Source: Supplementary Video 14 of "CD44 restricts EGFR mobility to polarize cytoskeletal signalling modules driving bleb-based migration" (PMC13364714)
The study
The authors squeeze A375M2 human metastatic melanoma cells to a height of 3 µm between low-adhesion (PLL-g-PEG-coated) surfaces, film the membrane blebs they form and how they move, and test the part played by membrane receptors and cytoskeletal signalling.

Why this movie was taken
It tests the transmembrane protein CD44 by knockdown and rescue. Phase-contrast time-lapse, greyscale; no fluorescence channel is described for this movie. Six panels, labelled in the frames. Top row, left to right: control siRNA, CD44 siRNA 1, CD44 siRNA 2 (both target the 3′ UTR of CD44). Bottom row: the same three siRNAs, each with CD44–GFP added back. The caption places control + CD44–GFP at bottom right, but the frame labels put it at bottom left. The paper sorts cells by bleb shape and lifetime: small round transient, multiple elongated, or single elongated (under or over 25 min). The printed clock runs from 0 to 22 min in the frames seen; scale bar 25 µm.

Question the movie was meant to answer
Does lowering CD44, or adding it back, change the blebs confined cells make and how the cells move?

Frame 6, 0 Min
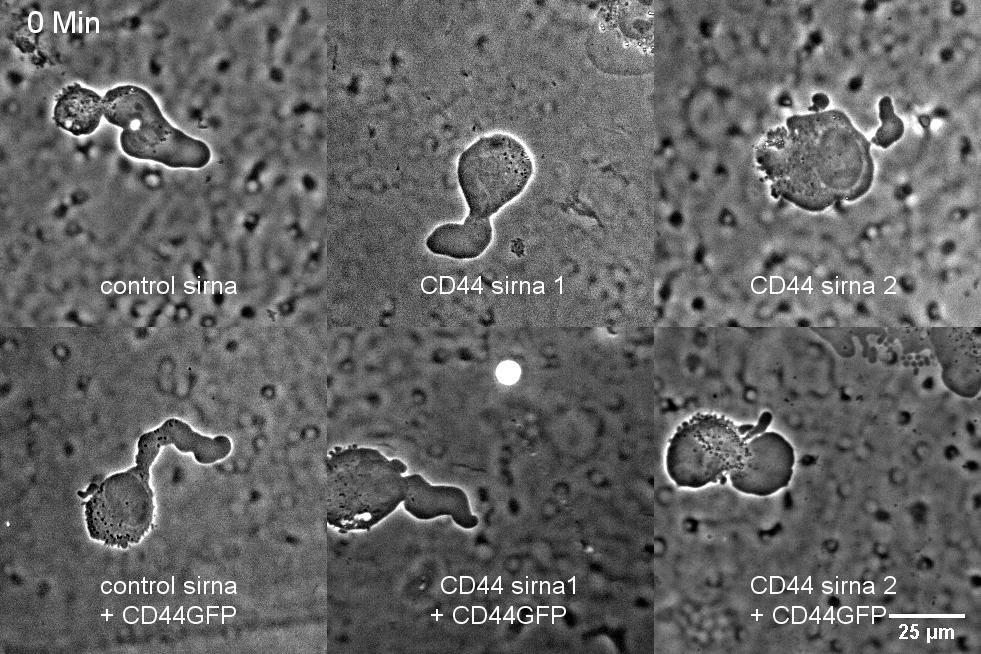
These are melanoma cells squeezed to 3 µm with little to grip, a state in which many cell types move by blebbing. Myosin II contracts the actin cortex and pressurises the cytoplasm; where membrane detaches from cortex, or the cortex tears, cytosol pushes out a bleb. Normally a new cortex assembles under the bleb membrane and pulls it back, but in confined cells one large bleb can persist, with cortex flowing from its tip to its neck; that flow, gripping by friction, drives confined A375-M2 cells forward (PMC8253594). CD44, a transmembrane hyaluronan receptor, can bind ERM proteins (PMC7073024) and so link membrane to the cortex; it might also couple that flow to the surroundings. Knockdown and CD44–GFP rescue test whether blebs or movement depend on it.

All six cells are already blebbing. The control has an elongated lobe, textured near its base and smooth toward its tip, joined by a narrow neck to a small granular rear. Control + CD44–GFP and siRNA 1 + CD44–GFP extend long blebs with few organelles. The siRNA 1 cell has one large necked bleb and the siRNA 2 cell, broad with small peripheral blebs, also carries a necked bleb about 17 µm long, so reduced CD44 does not rule out big or elongated blebs. The siRNA 2 rescue has a large rounded lobe and a short finger. Bleb lifetime and migration can't be judged yet, and each condition is one cell.

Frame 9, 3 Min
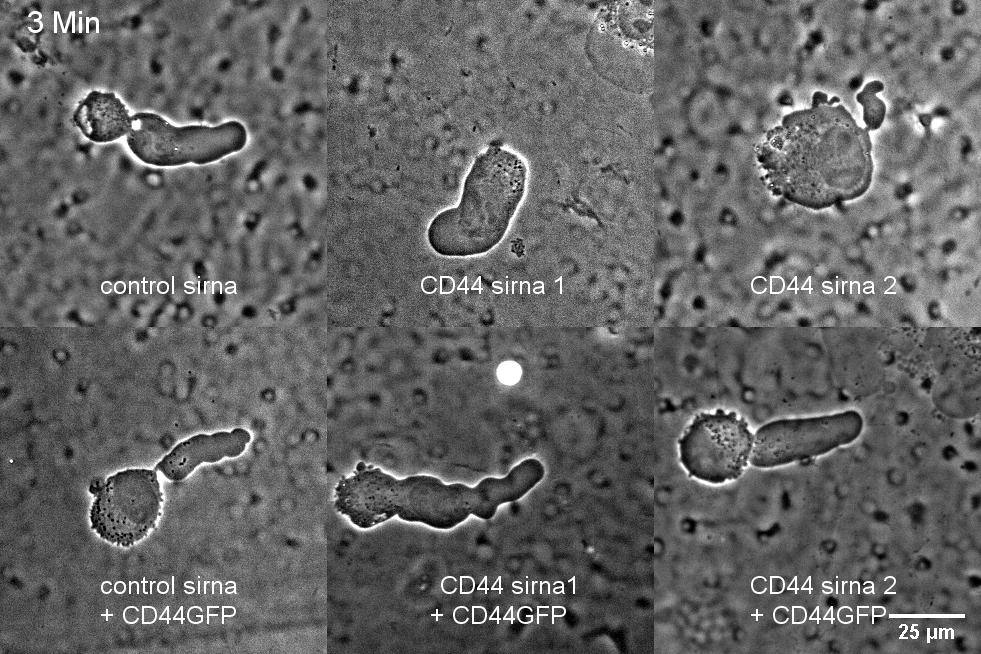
The melanoma cells now separate by whether one bleb leads and the body follows. In the siRNA 1 + CD44–GFP cell a large, smooth oval, probably the nucleus, passes with other cytoplasm through a widening neck and lies in the bleb base by 3 min, while new swellings extend the tip by roughly 20 µm; its rear follows, so this is translocation. The beaded outline suggests repeated local yielding of the tip cortex. The control advances at both ends, about 7 µm at the rear and 12 µm at the tip, keeping its constricted neck.

The siRNA 2 + CD44–GFP cell converts its round lobe into one elongated bleb within the first minute and loses its finger; its tip gains over 20 µm but its rear edge only about 4–5 µm. In control + CD44–GFP, too, the bleb straightens and extends further than the body moves, about 7 against 2 µm.

The siRNA 1 cell opens its neck and body contents, probably including the nucleus, enter the bleb, yet the front hardly advances, so a large bleb alone does not ensure movement. The siRNA 2 cell only reshapes its blebs, including the elongated one. Weaker cortex–membrane or surface coupling after CD44 loss could explain this, but single cells cannot establish it.

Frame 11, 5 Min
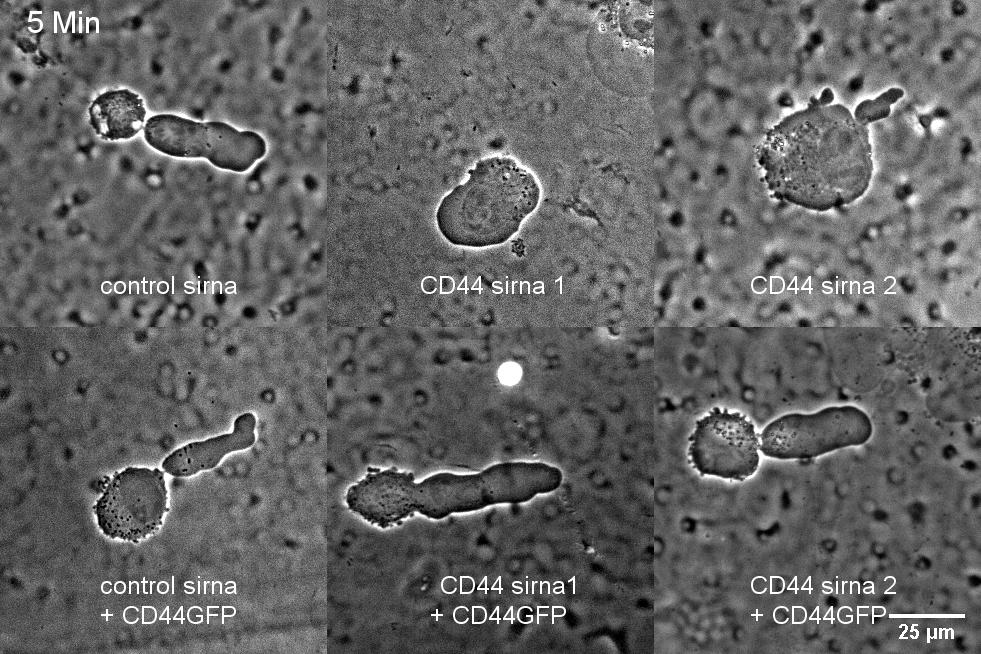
The melanoma cells with one persistent bleb keep moving behind it, while the siRNA 1 cell loses its polarity. Its large bleb shortens and merges with the body, leaving a rounded cell with only a slight side bulge. The front pulls back a few micrometres, so the bleb is being reabsorbed, probably because contraction is no longer biased to one end.

The control moves about 5–7 µm at both ends, its tip swelling and turning. In siRNA 1 + CD44–GFP, the thin tip fills into a broad lobe, smoothing the beaded outline, and the front advances about 6 µm and the rear about 5 µm. The siRNA 2 + CD44–GFP body now follows its bleb by about 3 µm as granules appear in the bleb base beyond the narrow neck. Control + CD44–GFP buds a new swelling at its tip, and its body also shifts by about 3 µm once plate drift is removed.

The siRNA 2 cell swings and reshapes its elongated bleb, still about 17 µm long, without moving. Neither knockdown cell now has a bleb that leads it, consistent with a CD44 role, though each is one cell.

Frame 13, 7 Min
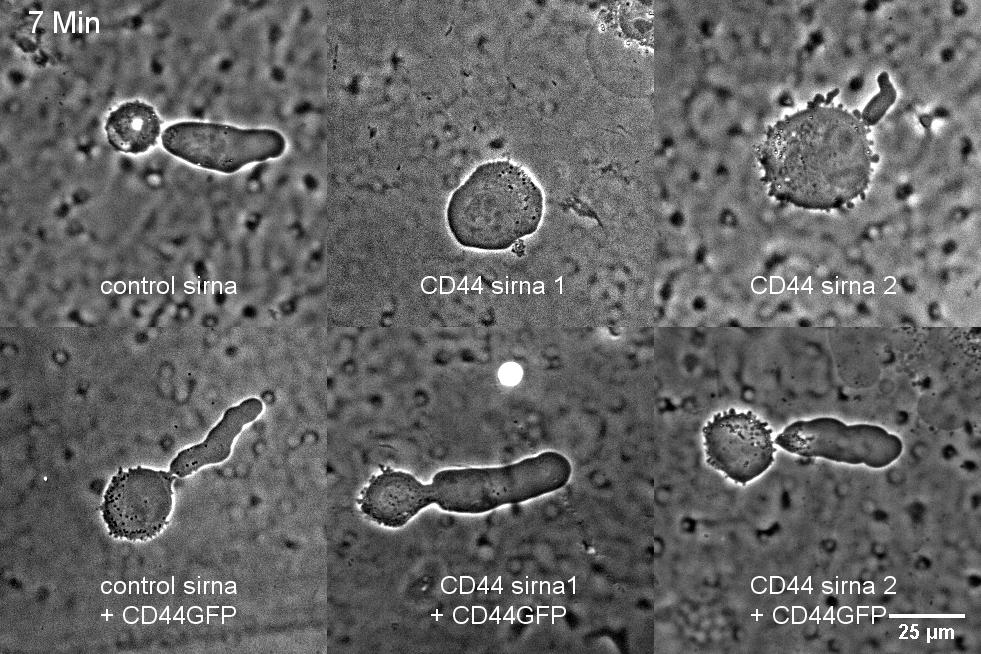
Cells with a leading bleb now move body and bleb together. In confined A375-M2 cells cortical actin flows from bleb tip to neck and drives the cell by friction (PMC8253594), so the body is probably towed, though a contracting rear could add a push. In siRNA 1 + CD44–GFP the small rear body shrinks slightly and its neck draws out and narrows. The rear advances about 3 µm in the first minute while the tip broadens; the tip then gains about 3 µm, probably because cytoplasm was squeezed forward first.

The siRNA 2 + CD44–GFP cell shows the reverse order: its bleb lunges about 8 µm in the first minute while bending, then the body catches up, about 5 µm in all. Granules gather at the bleb base, perhaps held by rearward flow and the neck. The control moves about 6 µm at both ends. Control + CD44–GFP extends its bleb and its body follows by 2–3 µm.

Neither knockdown cell travels. The siRNA 1 cell rounds up further, losing its polarity without starting a new bleb; the siRNA 2 cell sprouts more small blebs around its edge, so it still contracts, but without one favoured site.

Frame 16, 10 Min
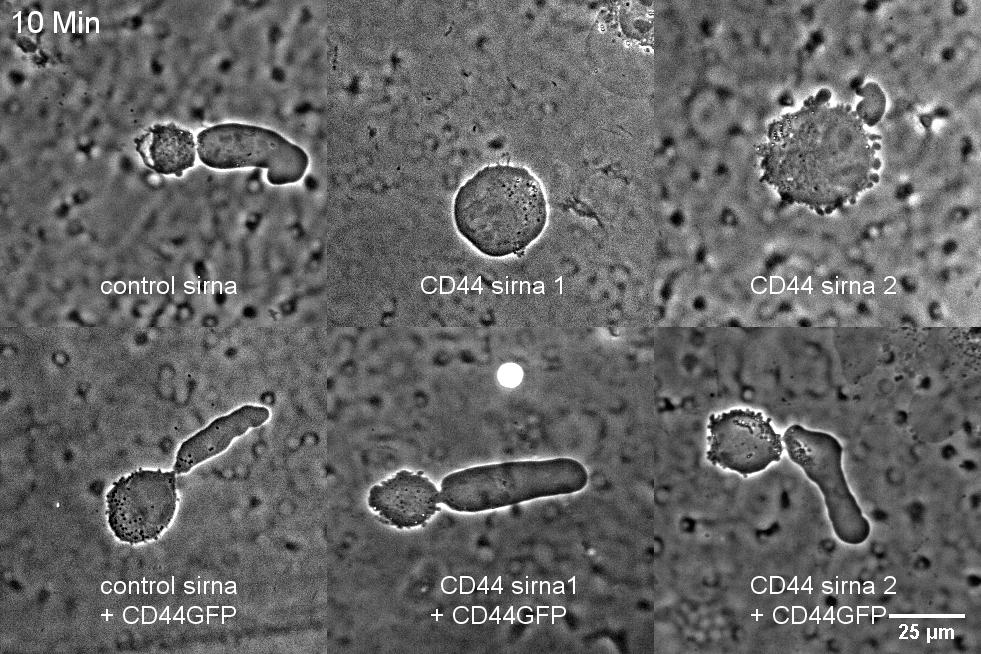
Stable-bleb cells keep a leading bleb but can redirect it, so persistence and direction look separable. The control moves fastest: neck and rear advance about 10–11 µm, while its tip bends and, in the last minute, bulges sideways. The cortex there has probably yielded on one flank, steering the cell. The control's bleb base now shows a pale body with dark, nucleolus-like spots, probably the nucleus, so the rear it pulls is mainly a granular remnant.

The siRNA 2 + CD44–GFP bleb keeps its roughly 40 µm length but bends and points about 50–60° away within the last minute, with granules still at its base. A swing about the narrow neck, with little anchoring to the plates, fits best, although rapid regrowth can't be excluded. Its body, which still holds a nucleus-like oval, gains only about 2 µm. In siRNA 1 + CD44–GFP the neck tightens, the bleb straightens and both tip and rear gain about 5 µm. Control + CD44–GFP, its nucleus also in the body, nearly stalls, so a long bleb with CD44 present doesn't guarantee travel.

The siRNA 1 cell becomes almost round. The siRNA 2 cell's finger shortens and swells without leading the body; its rim keeps blebbing.

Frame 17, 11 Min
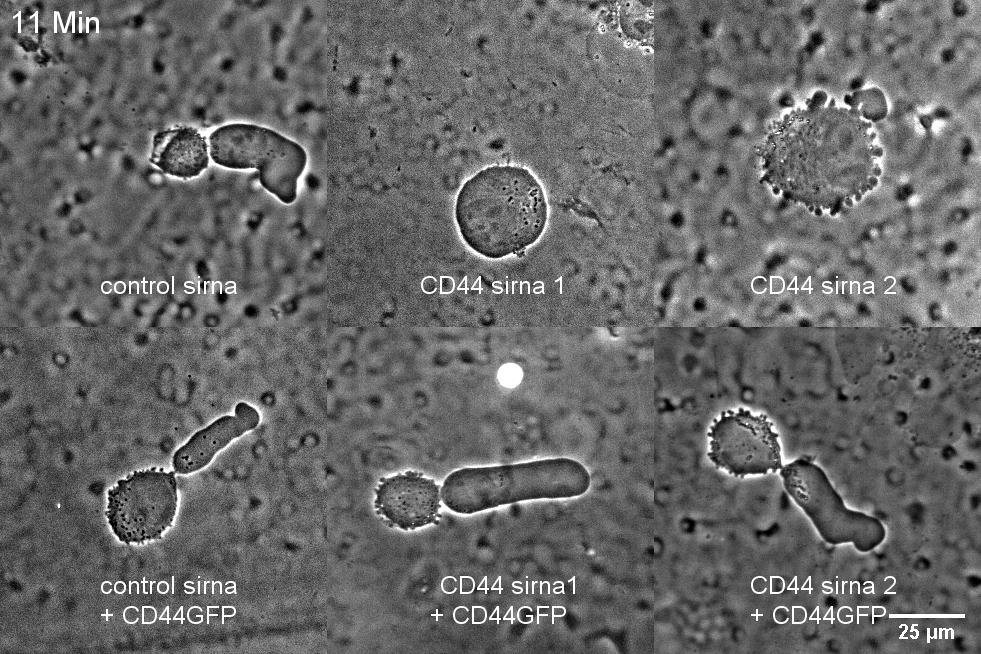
The bleb tip now acts as the steering end of these melanoma cells. In the control, the flank bulge grows by about 6 µm into a new front while the former tip stalls, and the neck and rear still advance about 5 µm. Cytoplasm is probably being diverted to where the tip cortex yielded, while the bleb keeps drawing the rear along behind it.

The siRNA 2 + CD44–GFP bleb turns roughly 20° back toward the outward direction and swells at its tip. Its neck shifts about 7 µm along the body edge, but the body barely advances. This favours a loosely anchored bleb pivoting at its neck. In siRNA 1 + CD44–GFP, the rear gains about 1–2 µm and the tip only about 1 µm as the neck tightens. The control + CD44–GFP bleb shortens by about 3–4 µm despite a small tip knob, so recoil is outpacing extension.

The siRNA 1 cell stays round and still. The siRNA 2 finger contracts into a round bleb, again without moving its cell.

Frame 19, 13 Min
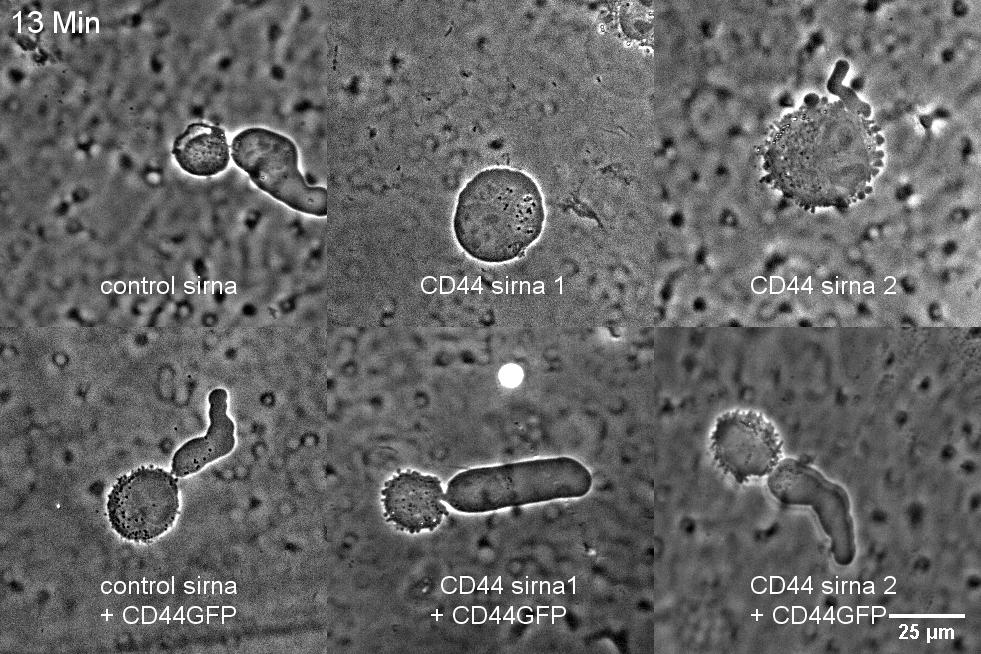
Tip steering becomes migration only when the rear follows. In the control, the flank bulge becomes the leading front and passes out of view, at least 12 µm on. Its former tip is absorbed into the bend, while neck and rear advance about 7 µm. The granular rear keeps its size, so it is probably dragged by the bleb and not emptied into it.

In control + CD44–GFP, the tip knob grows into a sideways arm and the bleb bends sharply, but the body stays put. The siRNA 2 + CD44–GFP bleb first swells into a blunt lobe, then sends a narrower extension off at a new angle; its body barely shifts. Repeated yielding of tip cortex fits both. In siRNA 1 + CD44–GFP rear and tip each gain only about 1 µm, so travel is slowing.

The siRNA 2 cell's round bleb empties into a bent finger 15–20 µm long, yet its body does not follow: low CD44 still permits elongated blebs. The siRNA 1 cell remains round and shifts by about 2 µm.

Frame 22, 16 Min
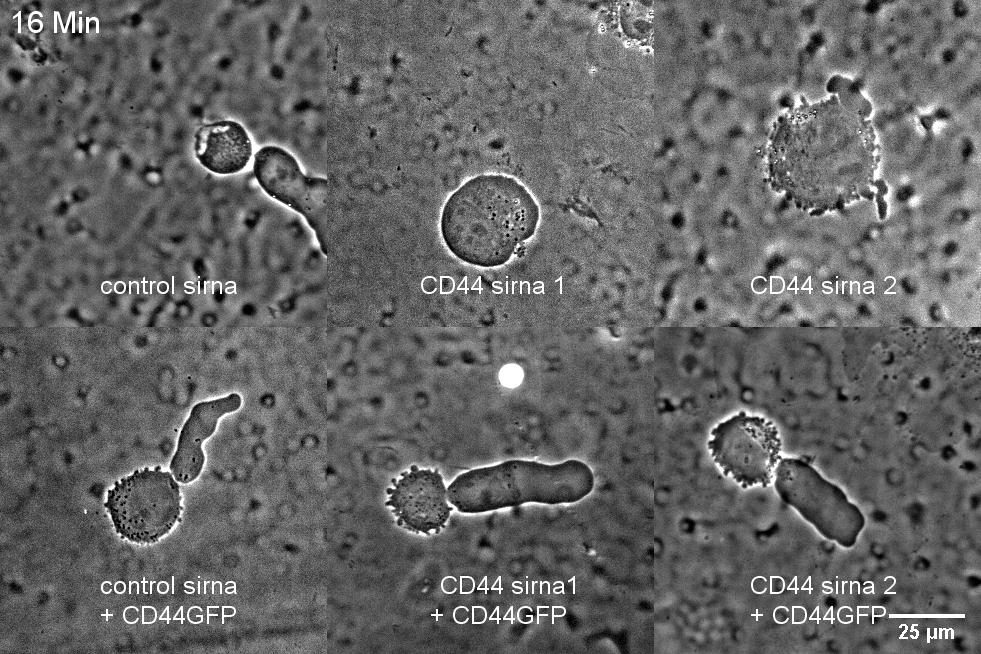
Only the control melanoma cell still turns front growth into clear travel: its rear body gains about 7 µm, and its visible bleb narrows as contents move toward a front beyond view. The nucleus-like body with its dark spots stays at the bleb base, just ahead of the neck. The neck is now too thin to resolve, but the rear keeps pace, so it is probably still tethered.

The rescue cells mostly reshape their blebs. The siRNA 2 + CD44–GFP bleb straightens and lengthens to about 45 µm within a minute, then shortens to below 40 µm and thickens with a side knob, probably by cortical contraction redistributing trapped fluid. The control + CD44–GFP bleb loses its sharp bend and sends out a narrow sideways tip. Neither body follows. In siRNA 1 + CD44–GFP the rear gains 2 µm while a waist forms behind a stalled tip.

The siRNA 1 cell, round until now, moves its far edge out by 4–5 µm and forms a notch marking off a shallow bulge. The notch sits where the cell meets a clump of debris, so the cell may be wrapping an obstacle as it shifts; returning polarity is not shown. The siRNA 2 finger collapses, regrows and collapses, and a second finger emerges elsewhere, so competing, short-lived blebs leave its body in place.

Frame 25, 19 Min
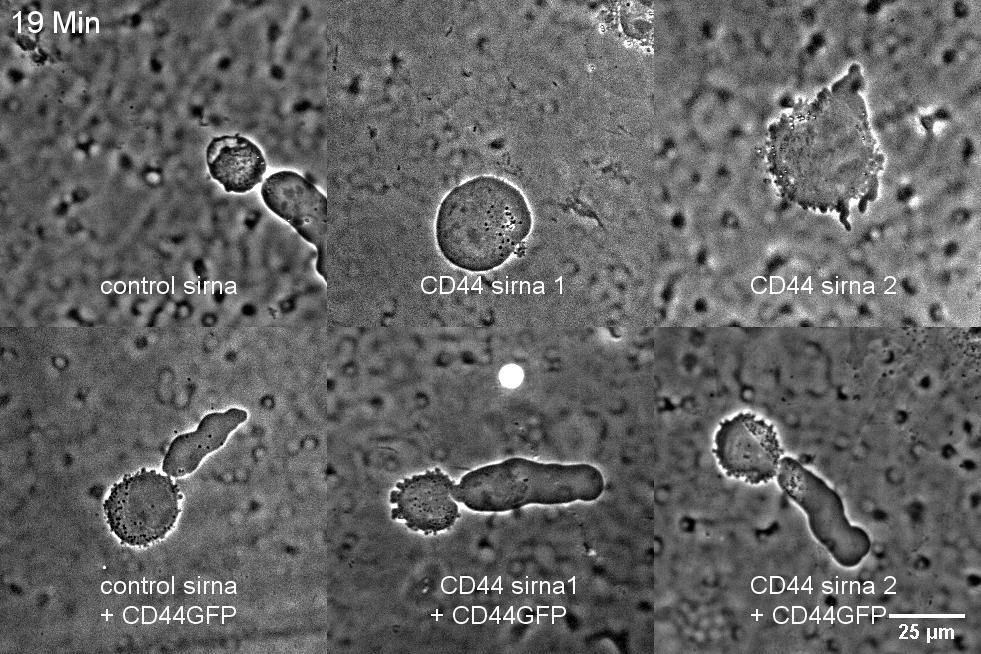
The control melanoma cell keeps migrating: rear body and bleb base advance together by about 8 µm, as expected if the bleb is towing a tethered rear. Its previously smooth rear roughens with small bumps in the last minute, probably local blebs under the same pressure.

In siRNA 1 + CD44–GFP the stalled tip gains about 3 µm, almost all in the last minute, while the body is drawn toward the neck. The siRNA 2 + CD44–GFP bleb pinches into a waist and round head, smooths, then re-forms a milder waist, ending a little over 40 µm long. Granules reappear at its base, consistent with material entering through the neck, but its body gains under 1 µm. The control + CD44–GFP bleb swings about 20° around its attachment to a stationary body, again suggesting weak anchorage to the plates.

The siRNA 1 cell creeps about 2 µm away from its shallow notch without growing a leading bleb. The siRNA 2 fingers extend, hook and shorten, leaving their body in place.

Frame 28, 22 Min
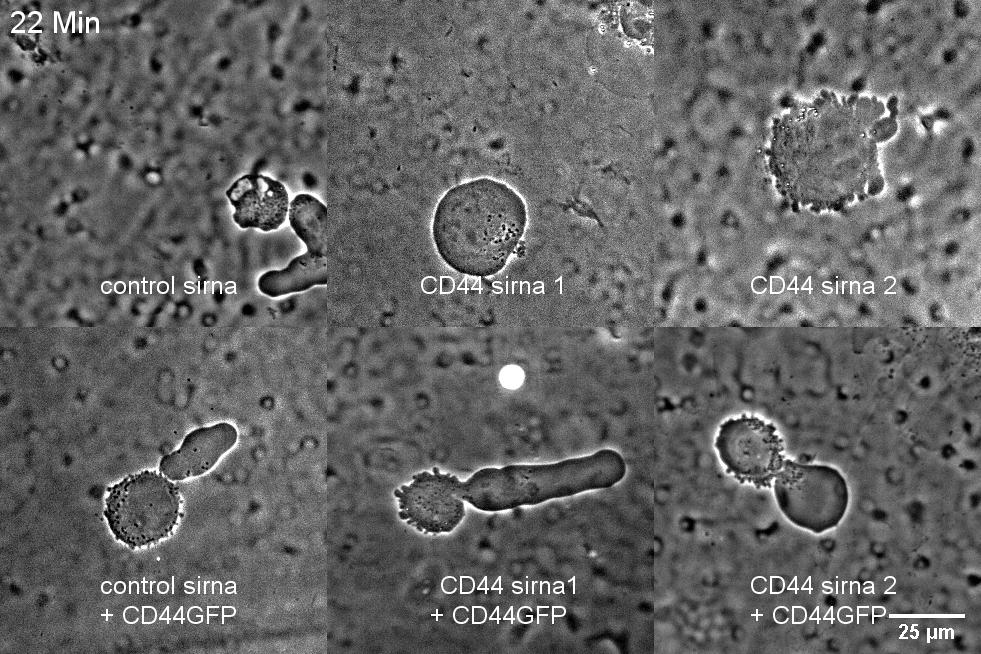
The melanoma cells redistribute cytoplasm within existing blebs, and only the control and siRNA 1 + CD44–GFP cells clearly travel. The control's rear advances about 14 µm and becomes lobed, while a bleb end re-enters view and lengthens backward at about 6–8 µm per minute. The bleb narrows toward that end at the edge of view, so the front has probably hooked round, though it may be a branch.

In siRNA 1 + CD44–GFP, the tip gains about 7 µm as the bleb thins, and the rear follows by about 2 µm. In both travelling cells the nucleus-like body lies in the bleb base; in both stalled rescue cells it lies in the body. The siRNA 2 + CD44–GFP bleb kinks, shortens and becomes a round lobe about 24 µm across. In the final minute its area falls by under a tenth at fixed height, so contents were probably reshaped by cortical tension, with little drained into the stationary body. Control + CD44–GFP shortens by about 5 µm and blunts its tip.

The siRNA 1 cell creeps 1–2 µm; in the siRNA 2 cell, a finger extends, then gives way to round blebs. Rescue cells thus keep a single bleb for 22 min, supporting a CD44 role in persistence more than travel, with one cell per condition.

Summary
Confined melanoma cells use cortical contraction to pressurise cytoplasm into blebs. They travel when one bleb persists and the rear follows; in this cell line cortical flow along the bleb, gripping by friction, is the known drive (PMC8253594), and the rear is probably towed. From 0 to 5 min the control and the three CD44–GFP cells each keep or form one elongated bleb, while the siRNA 1 cell reabsorbs its large bleb. By 11 min that cell is round and the siRNA 2 cell is ringed with small blebs.

The control's tip bulges sideways at 10–11 min and that bulge becomes its new front. Its rear moves about 65 µm net by 22 min, roughly 3 µm/min, though part of the bleb leaves view from 13 min. In siRNA 1 + CD44–GFP the tip advances about 50 µm, over half of it by 5 min, and the rear about 15 µm after 5 min. The siRNA 2 + CD44–GFP body moves about 16 µm, nearly all by 10 min. The control + CD44–GFP body moves about 9 µm once plate drift is removed, almost all by 10 min. Both stalled cells keep reshaping and swinging their blebs.

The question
Partly. Neither knockdown cell keeps a leading bleb (5, 11, 16 and 22 min), whereas the control and all three CD44–GFP cells do (same frames). This fits CD44 supporting bleb persistence. It is not needed to start or elongate a bleb: the siRNA 1 cell has a large one at 0 min, the siRNA 2 cell repeatedly makes ones about 17 µm long, and a CD44-siRNA cell in Supplementary Video 12 has a long bleb. Travel separates the conditions poorly. The siRNA 2 cell stays put, but the centre of the siRNA 1 cell shifts about 11 µm in 22 min, as far as the control + CD44–GFP body, and no CD44–GFP body matches the control. Each condition is one chosen cell, knockdown is not shown, and 22 min cannot separate blebs lasting under or over 25 min. The label conflict for control + CD44–GFP matters little for persistence, because all bottom-row cells keep a single bleb.

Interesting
1. Persistent blebs can fail to carry the body, as in control + CD44–GFP. Extra CD44 need not be the cause: a control-siRNA cell in Supplementary Video 4 keeps a long bleb for 24 min while its body moves only about 10 µm. In the two travelling cells here a nucleus-like body lies in the bleb base, leaving a small granular rear; in the two stalled ones it stays in the body. A lighter load may travel more easily, although another control-siRNA cell in Video 4 travels with its nucleus behind. Low confidence, few cells. Test: stain nuclei and relate their position and CD44–GFP level to speed, actin flow and traction across many cells.

2. The siRNA 1 cell, smooth and round, still shifts about 9 µm from 11 to 22 min without a leading bleb, its granules lying toward its trailing side. Its notch from 15–16 min sits where it meets debris, so that asymmetry may be obstruction. The plates there drift by under 1 µm, so the movement is fairly certain; its cause is not. Test: film debris-free cells with actin and myosin reporters.

3. The thin neck behaves like a hinge: blebs swing (siRNA 2 + CD44–GFP, 5 to 11 min) while bodies hardly turn. In other confined A375 cells myosin II concentrates at this neck and the neck slows diffusion between bleb and body (PMC4522647), and CD44–GFP in Supplementary Video 13 is bright in the body and bleb base but dim toward the tip. Moderate confidence in the hinge; whether CD44 steadies it is a guess. Test: image CD44 and myosin at the neck during swings, photoactivate a cytoplasmic tracer in knockdown cells, and cut the neck by laser.

